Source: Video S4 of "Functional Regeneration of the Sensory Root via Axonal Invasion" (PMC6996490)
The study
The authors use a focused laser to cut the central axon of a single dorsal root ganglion (DRG) in living, anaesthetised zebrafish larvae at 3 days post-fertilization, modelling spinal root avulsion. They film what the axon and its actin do afterwards, with and without drugs or altered Src.

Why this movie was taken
It belongs to the test of Src acting within DRG cells. Lifeact-GFP (shown in white) reports actin in cells expressing sox10:gal4. Video S4 is cited for animals also expressing mCherry-tagged constitutively active Src or, as control, normal Src; which is shown here is not labelled, and mCherry is not displayed. Single panel, confocal z-projection, one frame every 5 min; printed clock from 5 to 595 min. No scale bar is visible. A red circle in late frames is a mark added to the movie.

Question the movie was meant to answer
How do the cut axon and its actin signal change over the hours after injury in a DRG with altered Src?

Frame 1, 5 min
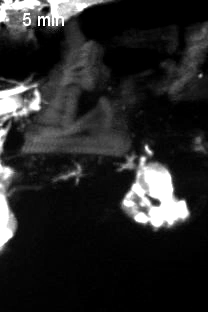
The dorsal root ganglion (DRG) is a small cluster of sensory neurons and supporting glia beside the spinal cord. Each neuron sends one axon to the periphery and one centrally, into the cord through the dorsal root entry zone, so touch signals reach central circuits. During development, pioneer axons cross that boundary with actin-rich, invasive protrusions called invadopodia. Avulsion breaks the central link, and regrowing axons often fail to re-enter. Src kinase can drive invadopodia assembly, so changing Src activity in these cells asks whether it alters the actin and behaviour of the cut axon.

Here the ganglion is a compact, intensely Lifeact-positive cluster; the signal is saturated, and sox10 driver activity probably includes glia, so neurons cannot be separated from their neighbours. A short process leaves its dorsal side and ends abruptly, and a small bright piece lies just beyond a dark gap. This fits a freshly cut axon, with the stump still attached to the ganglion and the piece a severed distal remnant, although a process leaving the imaged depth could look similar. Fine-branched cells nearby are probably other sox10-lineage cells, and the faint banded blocks look like muscle fibres. No regrowth can be judged yet.

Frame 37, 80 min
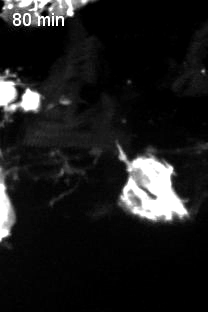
The ganglion first loses its injured stub, then a new actin-rich process grows beside that site. By 15 min the ganglion's dorsal face has bulged up over the stump and the detached piece is gone, consistent with the stump retracting and the remnant being fragmented or cleared, though either could have left the imaged depth. A dim, branched profile that lay against the ganglion's shoulder, next to the stump, joins the ganglion by about 20 to 30 min. From that place a thin, tapered spike lengthens until about 60 min, pulls back to half its length as a brighter stub at 70 to 75 min, then regrows by 80 min, now pointing more steeply dorsal.

Growth, collapse and regrowth in a new direction suggest a growth-cone-like tip sampling its surroundings through actin turnover. It could be the regrowing central axon, but its origin at the branched profile makes a glial process at least as likely. It shows no lasting, concentrated actin spot of the kind expected of an invadopodium, and no cord entry can be seen.

The ganglion's edge also becomes more angular and spiky, and nearby branched cells reshape their arms, so remodelling is not confined to the axon.

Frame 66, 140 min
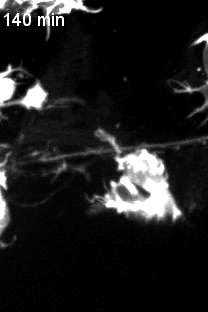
The dorsal process packs actin into its tip, then grows out as a thicker process. It is still thin at 90 min, but by 100 min Lifeact is concentrated in a compact knob at its tip while its reach shrinks only slightly. Bright actin persists there, changing shape, through about 130 min. By 135 min the process has lengthened clearly, and by 140 min it has a blunt end with dimmer, more even signal.

The tip probably paused while F-actin built up, then advanced as that actin spread. This is the first candidate for an invadopodium-like concentration, but a pausing or collapsed growth cone could look the same. Its duration of about 30 min falls in the class that later work on this system calls transient, against an hour or more for stable invadopodia (PMC12885379). The process overlaps a long, nerve-like strand that has become more visible, perhaps partly through focus drift; the projection cannot show whether it entered the cord.

The ganglion's flank also extends hooked and filopodia-like protrusions while a gap widens within it, and branched cells, probably sox10-lineage, move into view dorsally. Remodelling therefore remains widespread.

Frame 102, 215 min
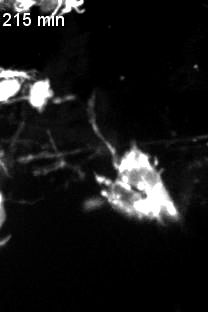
The dorsal process pulls back, then extends again toward a neighbouring cell. It is longest at 145 min, shortens by about a third by 165 min while its tip swells into a bright bulb around 155 to 160 min, then lengthens by nearly half between 175 and 190 min. By 215 min it is a slender, curved process with a slightly widened, dim end. The bulb and retreat look like a growth cone collapsing. Lifeact does not stay concentrated at the tip during the later advance, so that advance looks filopodial rather than invasive. Entry into the cord and growth outside it cannot be told apart.

The neighbouring cell had already held out a fine arm toward the process from about 140 min, and the two meet end to end, or overlap in depth, at 185 to 195 min. The arm then shortens to a brighter remnant, possibly after contact. Such an exchange could mean that the process is glial rather than axonal.

A separate fine filopodium stands on the ganglion's dorsal tip from about 145 to 190 min and then shrinks to a small peak. Within the ganglion, rounded dim areas rimmed by actin emerge, probably cell bodies. Its flank loses its long protrusions and becomes beaded by 215 min, which could mean blebbing or local stress.

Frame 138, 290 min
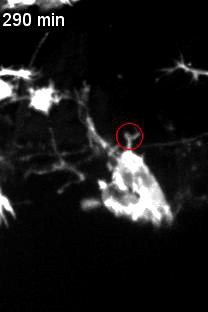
The ganglion sends out a second actin-rich process, from its dorsal tip, and this is the one the authors circle from 220 min. A slight peak becomes a tapered spike by 225 min, gains a brighter core around 245 to 250 min, forks by 260 min, and holds a short Y through 290 min without growing much longer. The core may be a brief F-actin concentration, as an invadopodium would need, but the fork, with actin spread into two arms, looks more like a growth cone exploring, and the ganglion's own glare reaches into the mark. Nothing shows cord entry.

The circle suggests that this is the injured axon's new growth. It also rises close to where the cut stump had stood on the ganglion, whereas the longer process is rooted farther along the shoulder and may be glial.

That longer process thickens, splits into several strands and appears joined to an arm of the neighbouring cell around 250 to 275 min. Glial ensheathment, bundled axons or a glial process are all possible. Another branched cell, probably of the sox10 lineage, extends in dorsally.

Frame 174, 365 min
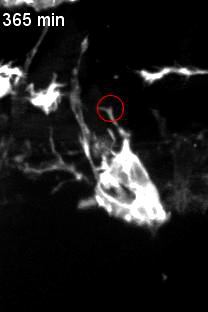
The circled process, probably the injured axon's new growth, commits to one arm of its fork and advances. Lifeact at the fork rises from 295 to 315 min, then one arm has shot out dorsally by 320 min while the other stays as a short side spur. The signal falls at once as the arm elongates. The tip then nearly stalls, bending over at 340 min and again from 355 to 365 min. A build-up of some 20 to 25 min before an advance could be a transient invadopodium, well short of the hour or more that later work on this system calls stable (PMC12885379). The bending tip fits a growth cone still choosing its direction, and cord entry cannot be judged.

The longer process makes its own leap dorsally between about 295 and 310 min. A new spike from the ganglion's flank, clear at 325 min, runs up to meet it by about 350 min, while the strand's original base fades to a haze. A second neurite or glial arm may be using it as a track, or the strand may be changing its attachment. An arm of the neighbouring cell still reaches the strand at 335 to 350 min. By 365 min a short, hooked process also rises beside the circled one.

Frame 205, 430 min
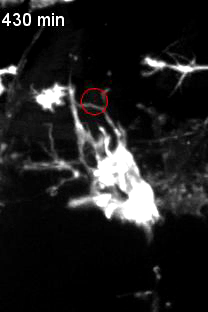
The circled process, probably the regrowing injured axon, turns sideways instead of advancing further dorsally. Its tip straightens at 375 min, then forks again by 385 min. The dorsal arm remains a short, dim spur, while the side arm elongates slowly and by 430 min appears to bridge to the longer process. The growth cone may be following a neighbouring cell surface, though crossing at different depths could look the same. Lifeact stays dim and spread along both arms, with no lasting focus. That fits exploration outside the cord, but it does not exclude an axon already inside, because in development DRG growth cones return to a filopodial form after entry (PMC6362287) and the axons bifurcate in the cord (PMC12885379).

The longer process loses its far dorsal reach between 395 and 430 min, leaving a thin thread and isolated specks, probably through retraction or pruning. Its base opens into a loop of strands, so it is remodelling rather than stably anchored.

The ganglion sends up stubby actin-rich protrusions, and its dim interior partly fills with signal, through cell rearrangement or changed focus. From about 380 min a dim process shows at its ventral end, in the direction the peripheral axon takes. Dorsally, another branched cell sprouts fine arms.

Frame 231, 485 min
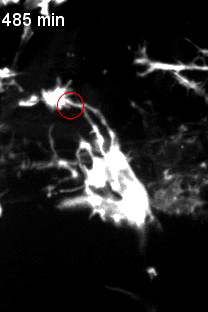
The circled process, probably the regrowing injured axon, commits to sideways growth and reaches a bright neighbouring cell. Its dorsal spur fades away by about 465 min. The side arm's tip brightens slightly near 445 min, pauses, then advances quickly from 460 min and touches or overlaps the neighbour by about 470 min. The neighbour takes part too: by 455 to 465 min it holds several short arms out toward the tip, and its body lies much closer to the ganglion than at the start. That brightening is brief and modest, so a growth cone meeting a cellular surface fits better than an invadopodium. Contact is uncertain in a projection, and nothing marks the cord boundary, so growth along the cord and growth within it remain equally open.

The longer process withdraws from its tip, shrinking to a faint thread by 455 min and then to a loop capped by a short bright stub. The circled tip stayed put as it left, so the apparent bridge at 430 min was overlap or a weak, transient contact.

From the ganglion, a stubby protrusion lengthens after 465 min and converges with the circled process by 475 min, thickening by 485 min. It may be a second neurite or glial arm using the first as a track.

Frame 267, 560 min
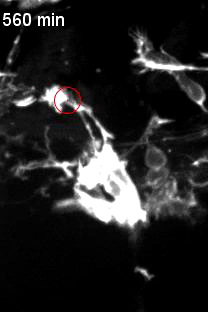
The circled process, probably the regrowing injured axon, stops advancing and holds its position against the bright neighbouring cell for the whole interval. From about 495 min saturated Lifeact forms a cap across the axon's end, continuous with the neighbour's body, and a dim veil spreads beside it, as if the tip had fanned out on that cell. Such stability favours adhesion over chance overlap, although the projection cannot prove contact. The cap lasts for more than an hour, as long as a stable invadopodium would, but it may be the neighbour's cortex, the axon's own actin, or both. The axon's shaft brightens at 520 to 545 min, then its end dims by 560 min. The second strand stays joined to it distally, so the pair behaves like a bundle. Cord entry is still not visible.

The ganglion meanwhile extends another process from its opposite flank. It appears at 505 to 510 min with a club-shaped tip, lengthens, and thins to a stalk with a branched end by 560 min, resembling a growth cone or migrating glial cell. The old process's basal loop collapses, completing its withdrawal.

Beside this new process, a dim, angular cell rounds up by 535 to 540 min, narrows at 555 min, and two rounded bodies lie there at 560 min. This is the sequence expected of mitosis, but a second cell entering focus is also possible.

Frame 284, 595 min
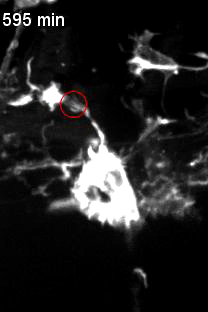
The circled process, probably the regrowing injured axon, loses its close association with the bright neighbouring cell, and its partner strand retracts. They still overlap at 570 min. By 575 min the bright cap over the axon's end is gone in a single 5-min step, with the neighbour compact again and the circled tip left dim and spread, like a fanned growth cone. Either the neighbour let go or actin at the contact dispersed. A patch of Lifeact brightens in the fan at 585 to 590 min and softens by 595 min, too brief and diffuse to show a stable invadopodium. The other strand frees its distal end by 575–580 min, forms a small terminal knob, and shortens to a hook on the ganglion by 595 min, so its bundling with the axon was only temporary.

The opposite-flank process reaches farther until about 585 min, then shortens. The rounded bodies beside it lose their outlines by 565 min, leaving division, spreading, death or focus change unresolved.

After nearly ten hours, the injured axon's likely regrowth still stands, with no demonstrable cord entry. In other work, axons that failed to re-enter withdrew to the cell body (PMC12885379); this one had not by the last frame. Without the Src condition, this cannot be attributed to active or normal Src.

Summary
DRG sensory neurons connect the periphery to the spinal cord, and avulsion cuts their central axons. Regrowth requires actin-driven extension, guidance and re-entry into the cord. In this ganglion, the probable stump no longer stands out by 15 min. A process grows from the neighbouring shoulder, where a branched profile joined the ganglion by 20–30 min. It extends and collapses repeatedly (70–75 and 145–165 min), concentrates Lifeact in a terminal knob at 100–130 min, and lengthens at 135–145, 175–190 and 295–310 min. It withdraws from about 395 min and is reduced to a basal loop by 485 min.

A second process, circled by the authors and probably the injured axon's regrowth, rises near the stump's old site, from a dorsal tip that bore a fine filopodium at 145–190 min. It is a spike by 225 min, forks by 260 min, brightens at the fork at 295–315 min, and advances by 320 min. It then turns sideways and reaches or overlaps a bright neighbouring cell by about 470 min. The process holds there to about 570 min, then ends with a dim, spread tip. A partner strand joins it at 475 min and withdraws by 595 min. Ganglion and surrounding sox10-lineage cells remodel throughout.

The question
Partly. The probable axon regrows, pauses, forks, turns and persists for more than six hours (365, 485 and 595 min). Lifeact gathers at its fork for only 20–25 min before the advance at 320 min, and for about 10 min at the tip at 585–590 min. Later work on this system classes peaks of 20–35 min as transient and those of 60–70 min or more as stable invadopodia (PMC12885379). One concentration does last over an hour, the saturated cap at the contact at about 495–570 min, but it cannot be assigned to the axon rather than the neighbour. Entry is undetermined: the cord boundary is unlabelled and depth is collapsed, and the fork and sideways turn could be exploration outside the cord or branching within it. In another movie of this study, whose condition is also unlabelled, the tracked tip stays bright for about two hours or more and the mark then travels far along the body axis; the tip here makes no such journey. The long process may be axonal or glial. Without the Src condition or a paired control, no effect can be assigned to Src.

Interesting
1. The long process withdraws while the circled one persists. This could reflect selection between neurites, or unrelated glial retraction. The sequence is clear, but a causal link is only a guess. Labelling single neurons and glia separately, then ablating one process, would test whether the other changes.

2. A second strand converges with the circled process from 475 min, then separates and retracts by 595 min. It may use the first as a temporary track. The association is visible, but adhesion is uncertain. Two-colour membrane labelling in three dimensions, followed by cutting the leading process, would test it.

3. The neighbouring cell and the ganglion draw together over the movie, roughly halving the distance between their centres by 455 min, and the cell holds arms out toward the axon before contact. It then caps the stalled tip until 575 min. Oligodendrocyte-lineage cells are known to contact the dorsal root entry zone and settle on DRG axons inside the cord (PMC9207214), so if this is one, real contact would support entry; otherwise the neighbour may simply anchor or stop the axon. Confidence in contact is low, and tissue drift contributes to the approach. A cell-type reporter, a labelled cord boundary and ablation of the neighbour would separate these readings.

